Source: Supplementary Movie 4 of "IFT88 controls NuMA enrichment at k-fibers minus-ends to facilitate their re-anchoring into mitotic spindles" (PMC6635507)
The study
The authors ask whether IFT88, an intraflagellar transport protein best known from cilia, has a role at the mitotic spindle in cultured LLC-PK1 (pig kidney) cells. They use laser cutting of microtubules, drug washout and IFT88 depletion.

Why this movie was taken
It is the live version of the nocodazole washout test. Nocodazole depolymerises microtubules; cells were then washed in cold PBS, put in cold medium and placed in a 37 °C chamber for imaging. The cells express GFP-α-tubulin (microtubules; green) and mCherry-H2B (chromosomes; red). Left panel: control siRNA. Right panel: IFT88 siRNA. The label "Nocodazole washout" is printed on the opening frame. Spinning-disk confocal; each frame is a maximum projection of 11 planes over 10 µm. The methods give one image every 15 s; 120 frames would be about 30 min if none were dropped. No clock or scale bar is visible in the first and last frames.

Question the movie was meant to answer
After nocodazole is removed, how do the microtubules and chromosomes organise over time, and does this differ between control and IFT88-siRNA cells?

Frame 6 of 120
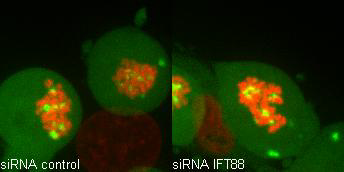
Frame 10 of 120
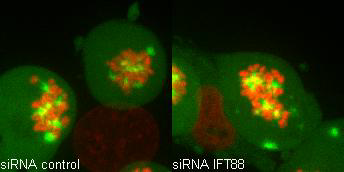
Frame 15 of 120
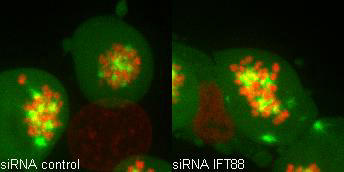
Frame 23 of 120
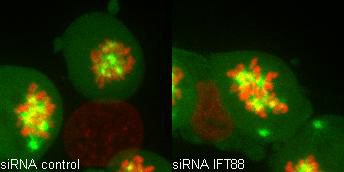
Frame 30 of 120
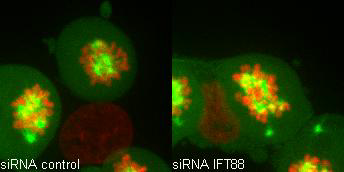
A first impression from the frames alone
Outlying asters in IFT88-siRNA cells nucleate early but join the chromosome array very late. Seen: both foci are bright by frames 4-6. The central one docks at about frames 65-75 and is absorbed by about frame 87. The neighbour's stays separate until about frames 103-117. In the upper control cell, a peripheral focus reaches the chromosomes by frames 10-15. Established: dynein gathers peripheral microtubule minus ends, and IFT88 has been placed in that pathway. Inference: nucleation is intact, while inward transport or integration is slow. Starting distance differs between cells and numbers are tiny.

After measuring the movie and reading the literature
Far-out microtubule asters join the spindle late
In two of two IFT88-siRNA cells with an aster far from the chromosomes, that aster took about 19 minutes or more than 29 minutes to merge after drug removal, but the one trackable control aster began much closer, so the movie cannot say whether loss of IFT88 caused the delay.

The causal test comes first: it cannot be made here. No control aster starts as far from the chromosomes as the two IFT88-siRNA asters, and there is no centrosome marker, rescue or depth.

When nocodazole is washed out, microtubules regrow around chromosomes and at outlying sites, probably centrosomes. The reported timing is real in 2 of 2 far foci. The central cell's focus is bright by frames 4-6, starts about 6 µm from the chromosome edge, lingers about 2 µm away from frame 40 to 64 and merges at about 77-78. The neighbour's starts at least 9.5 µm out and has not merged at the end. At 15 s per frame these are about 19 min and more than 29 min. The one trackable control focus starts about 3 µm out and merges by frame 14-16.

Is the delay just distance? Partly. A nearer focus in the central IFT88 cell merges by frame 23-25, and its last 2 µm take about as long as control. But distance is not all: over the last 3.1 µm the central far focus takes 8.5-12.5 min and the neighbour's does not finish, against about 2-3 min in control. That counts against a geometry-only reading and fits an IFT88 effect. It is two foci against one, at different times after washout and sensitive to threshold.

Who moves differs. In the neighbour the focus is stationary from frame 22 to 58 while the chromosome edge advances 0.59 µm/min; at frames 88-94 the focus moves about 3 µm inward in 1.5 min. A debris spot shows no matching drift. So in this cell the delay is not uniformly slow inward transport. The central cell differs: its focus creeps in as the cell rounds and the chromosome mass shortens from 14-16 to 11-12 µm. Projection may hide tilt in both.

Control cells are not uniformly quick either; the upper one looks bipolar only near frames 92-100.

The paper prints these cells in Fig. 3c without labelling or measuring the far foci, reports the broader delay with fixed-cell counts, and models k-fibre re-anchoring in Fig. 4b. A later paper repeats the IFT88-dynein role in moving peripheral clusters. What is left as new is small: individual tracks in two cells.

To decide: centrosome-marked 3-D tracks of many asters matched for starting distance, scoring parking and speed separately, with IFT88 rescue. If matched control asters park as long, the IFT88 reading falls.

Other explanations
A. IFT88 loss delays engagement or gathering of outlying asters (about 35%). For: 2 of 2 far foci slower over the last 3.1 µm than 1 of 1 control; paper's fixed-cell disorganisation (about 80% vs 40% at 5 min) and reduced NuMA; prior IFT88-dynein role with peripheral clusters. Against: 2 foci, 1 control, 1 siRNA; near IFT88 focus not slower over its last 2 µm; rapid late step of the neighbour's focus.
B. Rounding, rotation or depth hidden by maximum projection dominates (about 20%). For: central chromosome mass shortens from 14-16 to 11-12 µm; early movement (1.8 µm/min, f4-16) accompanies lifting of the whole cell. Against: after f28 the central focus moves away from a lower edge staying near 142-150 px.
C. Noise or debris (under 5%): both far foci are continuous and later show fibres; a true debris spot stays put.
All controls quick: not so. The upper control cell keeps a pole-like focus 5-6.7 µm from the chromosome centroid at f32-74 and looks bipolar only near f92-100; another control cell has one central aster at f108-120. This speaks against using panel-wide lateness as an IFT88 effect.

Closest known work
Nearest: PMC6635507 (source, opened): same movie and cells, general spindle-reorganisation delay; left over is only the tracking of individual far foci and who moves.
PMC7271317 (opened): states that IFT88 with dynein 1 relocates peripheral microtubule clusters to poles (its ref. 33); IFT52 depletion increases spacing of supernumerary centrosomes and slightly reduces centrosome speed before but not after nuclear-envelope breakdown; no such washout tracking in the passages read.
PMC11901018 (review, opened): repeats the peripheral-cluster role; primary paper not found in my searches, not read.
PMC5706958 (opened): NuMA recruits dynactin to minus ends after washout; NuMA loss detaches centrosomes; IFT88 did not come up in the passages read.
PMC317275 (opened): Drosophila spermatocytes whose centrosomes stay at the membrane build spindles around chromatin; different system.

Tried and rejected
First tracker masked red pixels and jumped to mask edges; replaced by a blob tracker. Control and near tracks fail after f12 and about f25, so the control merge is by eye. A geometry-only explanation was my first reading; the distance-matched test weakened it and I lowered it from 65% to 40%. Threshold choice moves the crossing of 3.1 µm by up to 16 frames (central) and 39 frames (neighbour). No far control focus exists. Neighbour chromosome centroid not used because the mass is cut by the frame edge. Other movies gave no test.

